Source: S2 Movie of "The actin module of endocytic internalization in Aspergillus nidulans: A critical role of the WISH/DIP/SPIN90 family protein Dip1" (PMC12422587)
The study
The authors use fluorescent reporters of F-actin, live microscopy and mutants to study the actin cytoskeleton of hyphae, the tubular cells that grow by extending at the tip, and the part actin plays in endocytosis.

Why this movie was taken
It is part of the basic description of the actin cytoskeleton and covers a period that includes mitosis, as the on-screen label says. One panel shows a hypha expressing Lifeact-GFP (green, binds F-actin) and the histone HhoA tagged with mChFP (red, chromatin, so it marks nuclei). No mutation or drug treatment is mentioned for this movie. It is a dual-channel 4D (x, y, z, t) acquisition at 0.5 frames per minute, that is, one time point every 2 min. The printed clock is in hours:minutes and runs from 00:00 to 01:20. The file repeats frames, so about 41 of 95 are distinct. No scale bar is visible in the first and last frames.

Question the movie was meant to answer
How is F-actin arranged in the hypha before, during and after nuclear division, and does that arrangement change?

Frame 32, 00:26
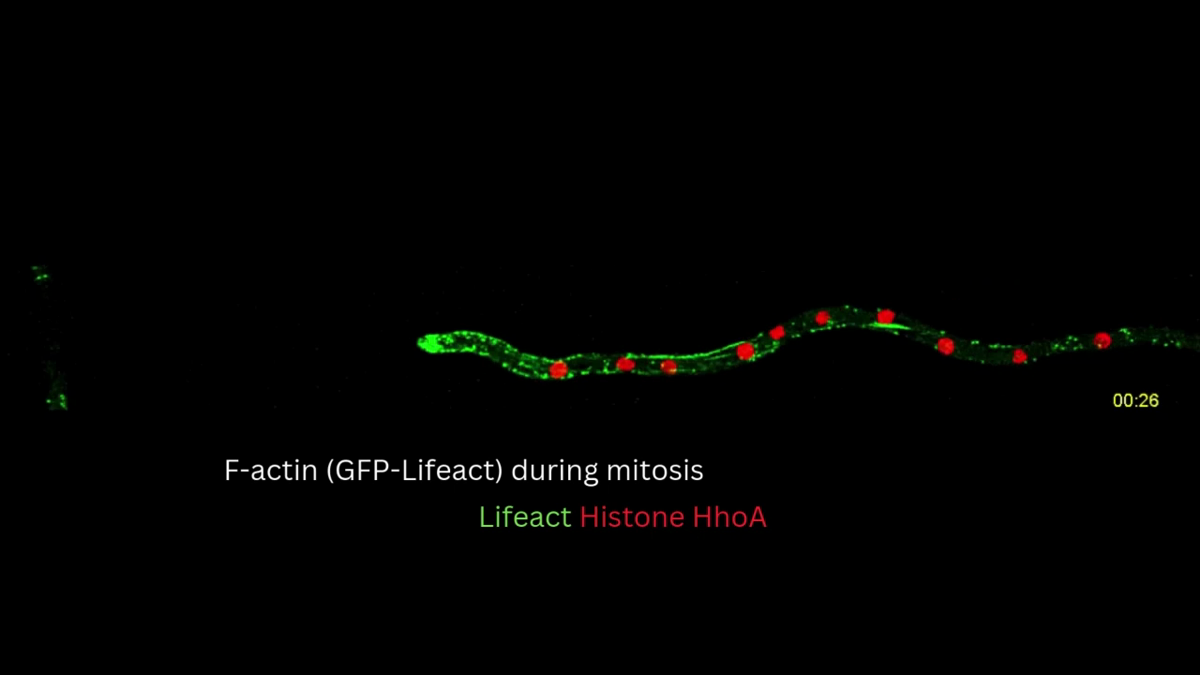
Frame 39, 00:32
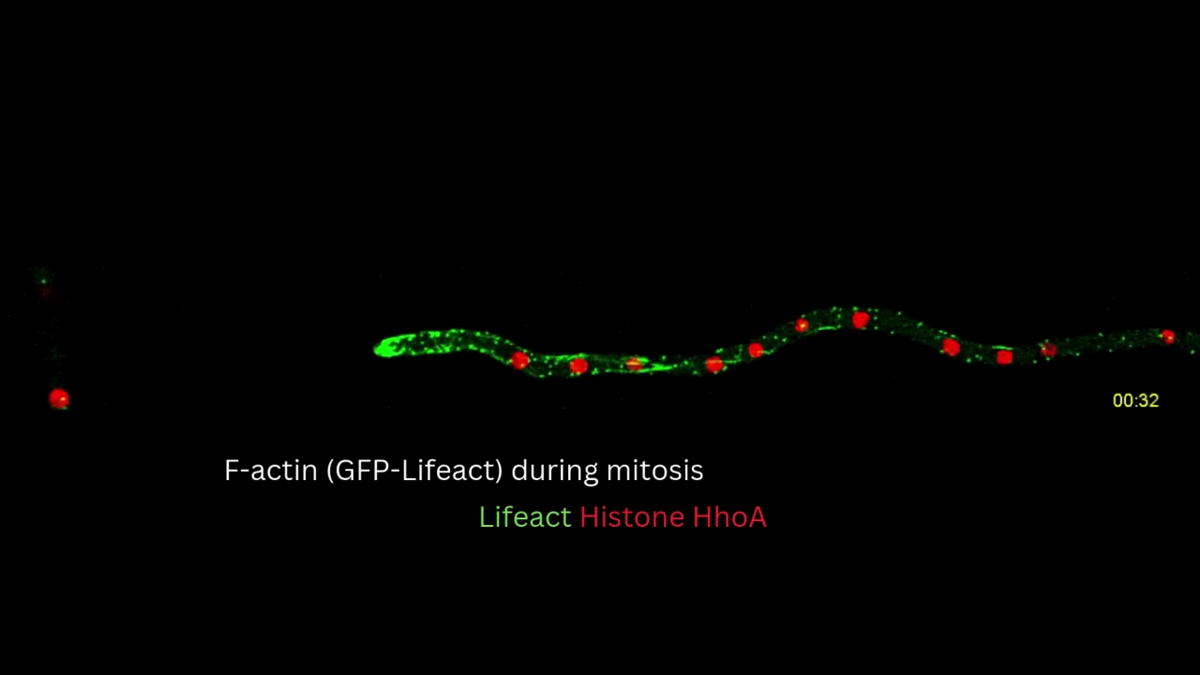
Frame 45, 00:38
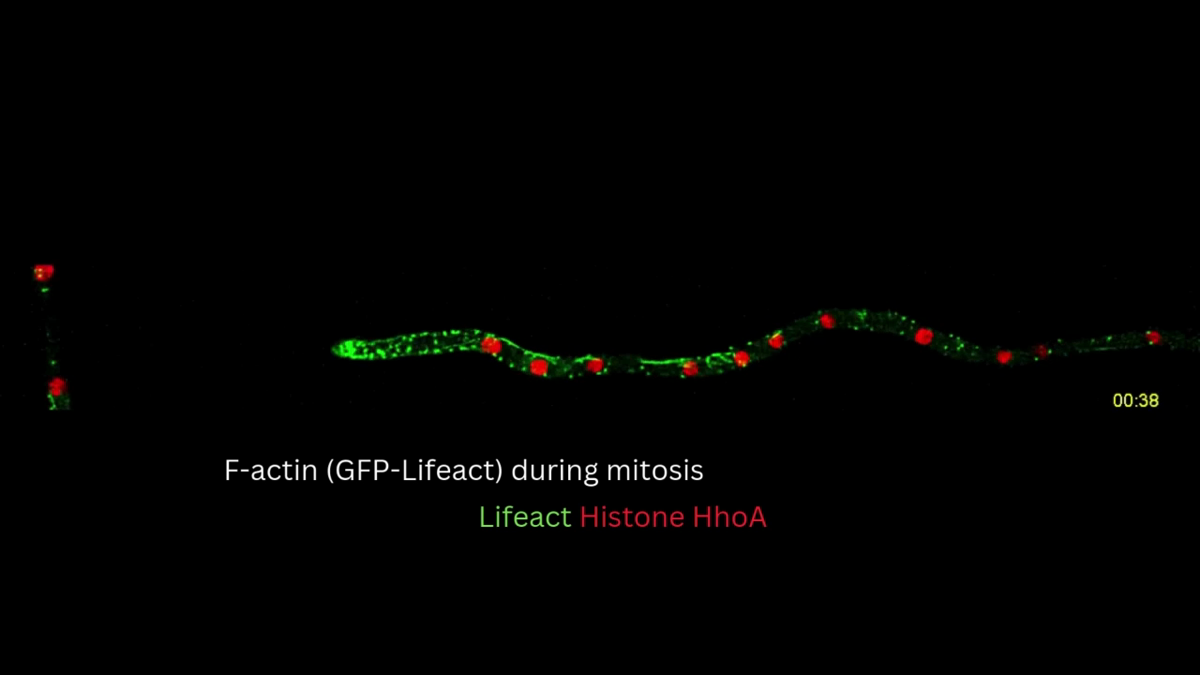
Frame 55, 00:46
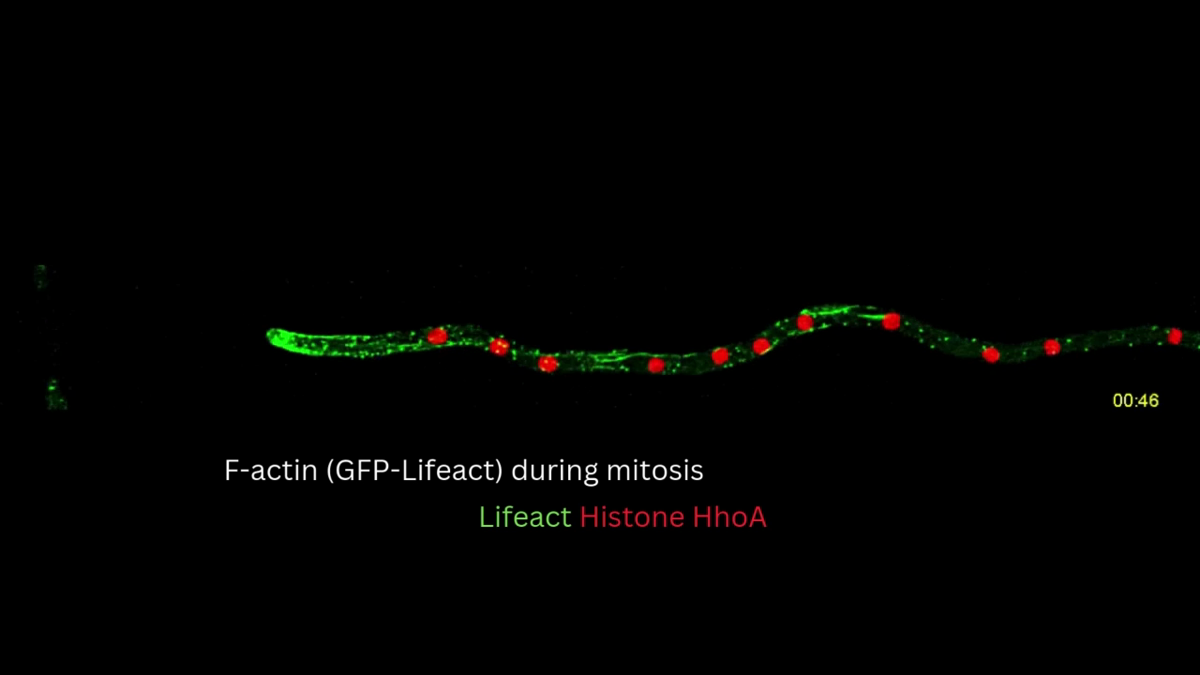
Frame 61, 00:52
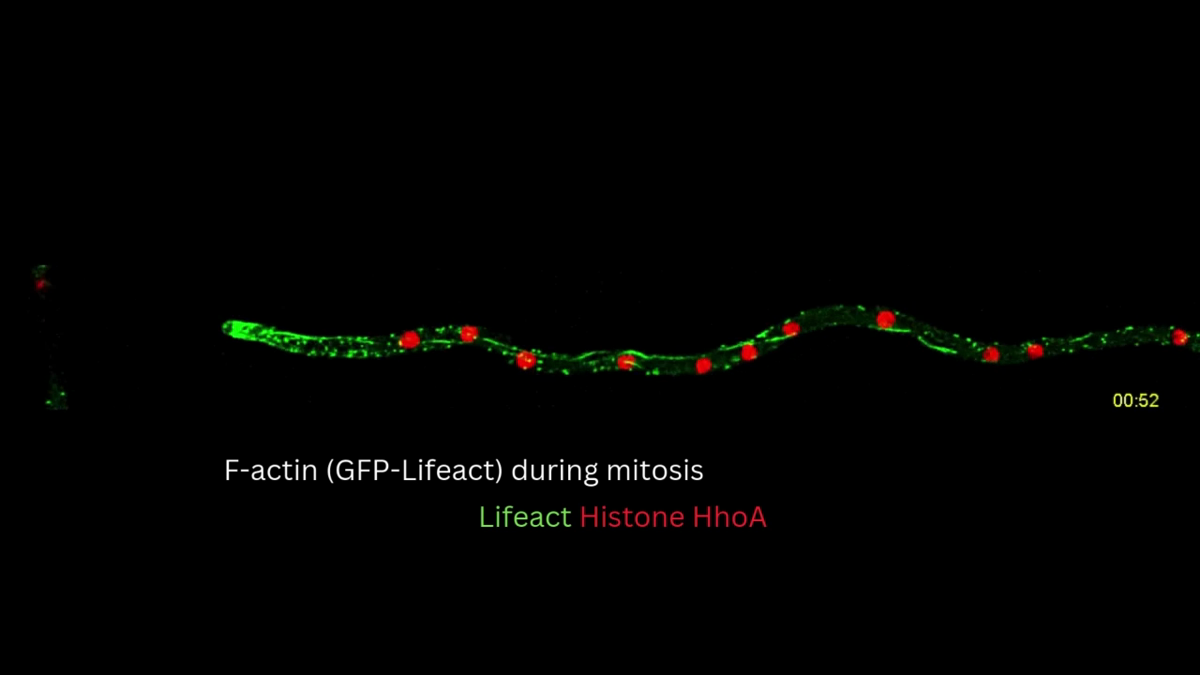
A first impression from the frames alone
After division the nuclei spread like a stretching chain, which was not visible before division. Frames: from 00:00 to 00:16 the four nuclei advance by similar amounts, with the third and fourth slightly ahead, and keep a mean spacing of roughly five to six hyphal widths. Division about halves the spacing. From 00:40 to 01:20, displacement falls fairly smoothly with distance from the tip. The front nuclei move most of the tip distance and the tenth and eleventh move little or slip back. Mean spacing widens to roughly four widths. The notes stress individual positioning, but over 20 min the pattern looks collective. Inference: nuclei may sense or restore spacing, for example through repulsion between microtubule asters, so the array relaxes toward its pre-division density. A transport gradient set only by distance from the tip would look similar, because the later view includes nuclei farther from the tip.

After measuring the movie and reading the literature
After division, the row of nuclei stretches
In the one growing fungal hypha filmed, four nuclei moved forward together at about the same speed before they divided; afterwards nuclei farther from the tip moved more slowly and those near the rear of the view almost stopped, so the row stretched, for a reason that this movie cannot settle.

First, the limits. This is one hypha and one division. No other movie has a nuclear marker, no septum is labelled, and nothing is perturbed, so every statement about cause is untested.

I tracked all visible nuclei along the midline at 41 distinct time points. The old hypha drifts by less than a pixel along its length.

Before division four nuclei advance at 0.71-0.92 of tip speed, the rear two no slower than the front two, and gaps do not open. After division speed falls from about 0.8 of tip speed at the front to about 0.1 at nuclei 10 and 11, and mean spacing grows from 2.7 to 3.7 hyphal widths. The slope is negative in 20 of 20 post-division windows and positive before. The later view does include nuclei farther back, but this is not the whole explanation: at equal tip distance, 2 of the 4 pre-division nuclei (435 and 566 px back) outran all their post-division counterparts, 0 of 6 matches each; the front two did not differ. So the observation stands in this hypha.

Why the row stretches is open. The reader's idea of spacing control gets mixed evidence. The two tightest gaps opened most in proportion, as repulsion would predict, and small gaps tended to grow more, but not significantly; gaps 1-2 and 2-3, also small, barely opened, and overall unevenness did not change. A neighbour-coupling test was negative but too weak to count. Spacing regained about 70% of its earlier value and no second division was filmed.

The alternative I slightly favour is a nearly stationary rear. The line through post-division speeds reaches zero near the right edge of the view in 4 of 4 windows while the tip advances about 280 px, where before division a nucleus passed at 7.3 px/min. Septa in this fungus form after mitosis and leave a multinucleate tip cell. But the place is partly extrapolated and coincides with the image edge, the last nucleus still crept forward at 1.6 px/min, no lasting ring is visible, and wall position predicts speed no better than tip distance (R2 0.73 and 0.71). A cell-cycle change in nuclear transport would fit too.

The source paper uses the movie only to say that actin organisation persists in mitosis; Fig 2C shows frames without tracking nuclei. Re-spacing of nuclei in shared cytoplasm is a known theme. What is left as new is a before/after speed profile in one A. nidulans hypha, and older nuclear-migration papers that I could not read may already contain it. A wider field with a septum marker, a septation-defective strain and several hyphae would decide.

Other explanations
1. Cell-cycle change in how far behind the tip nuclei are carried (microtubule or dynein state), no septum. For: timing; speed near 450 px recovers from 0.41-0.48 (28-42 min) to 0.73 (66-80 min). Against: little recovery near 550 px (0.47 at 66-80 min). Not tested by any perturbation. About 25%.
2. Spacing sensing or repulsion (reader). For: stretch follows doubling of density; the two tightest gaps, 5-6 (1.5 W) and 4-5 (2.4 W at 40 min, 1.4 W at 28 min), did open, by 88% and 60%; fractional gap growth tends to be larger in small gaps (rho -0.45, p 0.19; -0.54, p 0.11), not significant; within a nucleus speed follows gap asymmetry (r 0.44, lagged 0.36; a nucleus wobbling about its own path would also give this). Velocities of neighbours correlate (mean r 0.35, falling to 0.09 four apart), as shared transport would also give. Against: small gaps 1-2 and 2-3 barely open; absolute gap growth does not follow gap size (rho -0.08); CV unchanged. Detrended neighbour coupling is null (p 0.66-0.87), but simulated springs show the test lacks power (0.047±0.052), so it does not count against. About 20%.
3. One unchanged rule of tip distance. Contradicted by 2 of 4 pre-division nuclei in this hypha; predicts 0.57 and 0.46 for nuclei 3 and 4, observed 0.88 and 0.92. Under 3%.
4. Rank from the tip: as good a fit after division (R2 0.76) and nearest to the pre-division values (0.69 and 0.62 against 0.88 and 0.92). Descriptive, no mechanism. Under 3%.
5. Drift or repeated frames: excluded.

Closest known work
Nearest opened: PMC7600787 (review): Ashbya nuclear repulsion and re-established internuclear spacing (Anderson 2013, cited there), dynein-dependent distribution, parasynchronous A. nidulans mitosis. Same theme; left as new here is only a before/after speed profile in one A. nidulans hypha.
PMC3281053 (opened): A. nidulans septation follows mitosis and is asymmetric; supplies the septum idea; no nuclear speed profile in the passages read.
PMC9259616 (opened): cricket syncytium, nuclear speed biphasic after division and co-varying with density; repulsion rejected for asymmetric pulling.
PMC6775453 (opened): Phytophthora nuclei carried passively or rerouted to depleted regions, near-equal spacing; cites saltatory mass movement of nuclei in A. nidulans.
PMC3691152 (opened): A. nidulans with HhoA-mCherry through mitosis, about the ER.
PMC4767323 (opened): Candida sister-nucleus migration.
PMC12456952 (opened): A. oryzae, fairly even nuclear spacing, synchronous division.
Not readable: PMC5328623 (Gibeaux 2017). Suelmann 1997 on A. nidulans nuclear traffic is recalled only, not returned by searches; it may already describe this.

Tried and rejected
Drift. One unchanged tip-distance rule. Wall position as a better predictor than tip distance: not discriminating. Gap-size relaxation: not significant, with a trend in fractional growth in the direction repulsion predicts. Neighbour coupling: null but underpowered by its own simulated control. Septum in view: none that persists. Earlier wording that the front trio was the closest-packed group is withdrawn: gaps 4-5 and 5-6 were tighter and did open. The first frame-difference run missed the hypha (repeated). The tip finder failed on a few frames, which were interpolated. Nuclei merge at 22-24 min, so tracks start at 28 min and sister identity is not assigned.

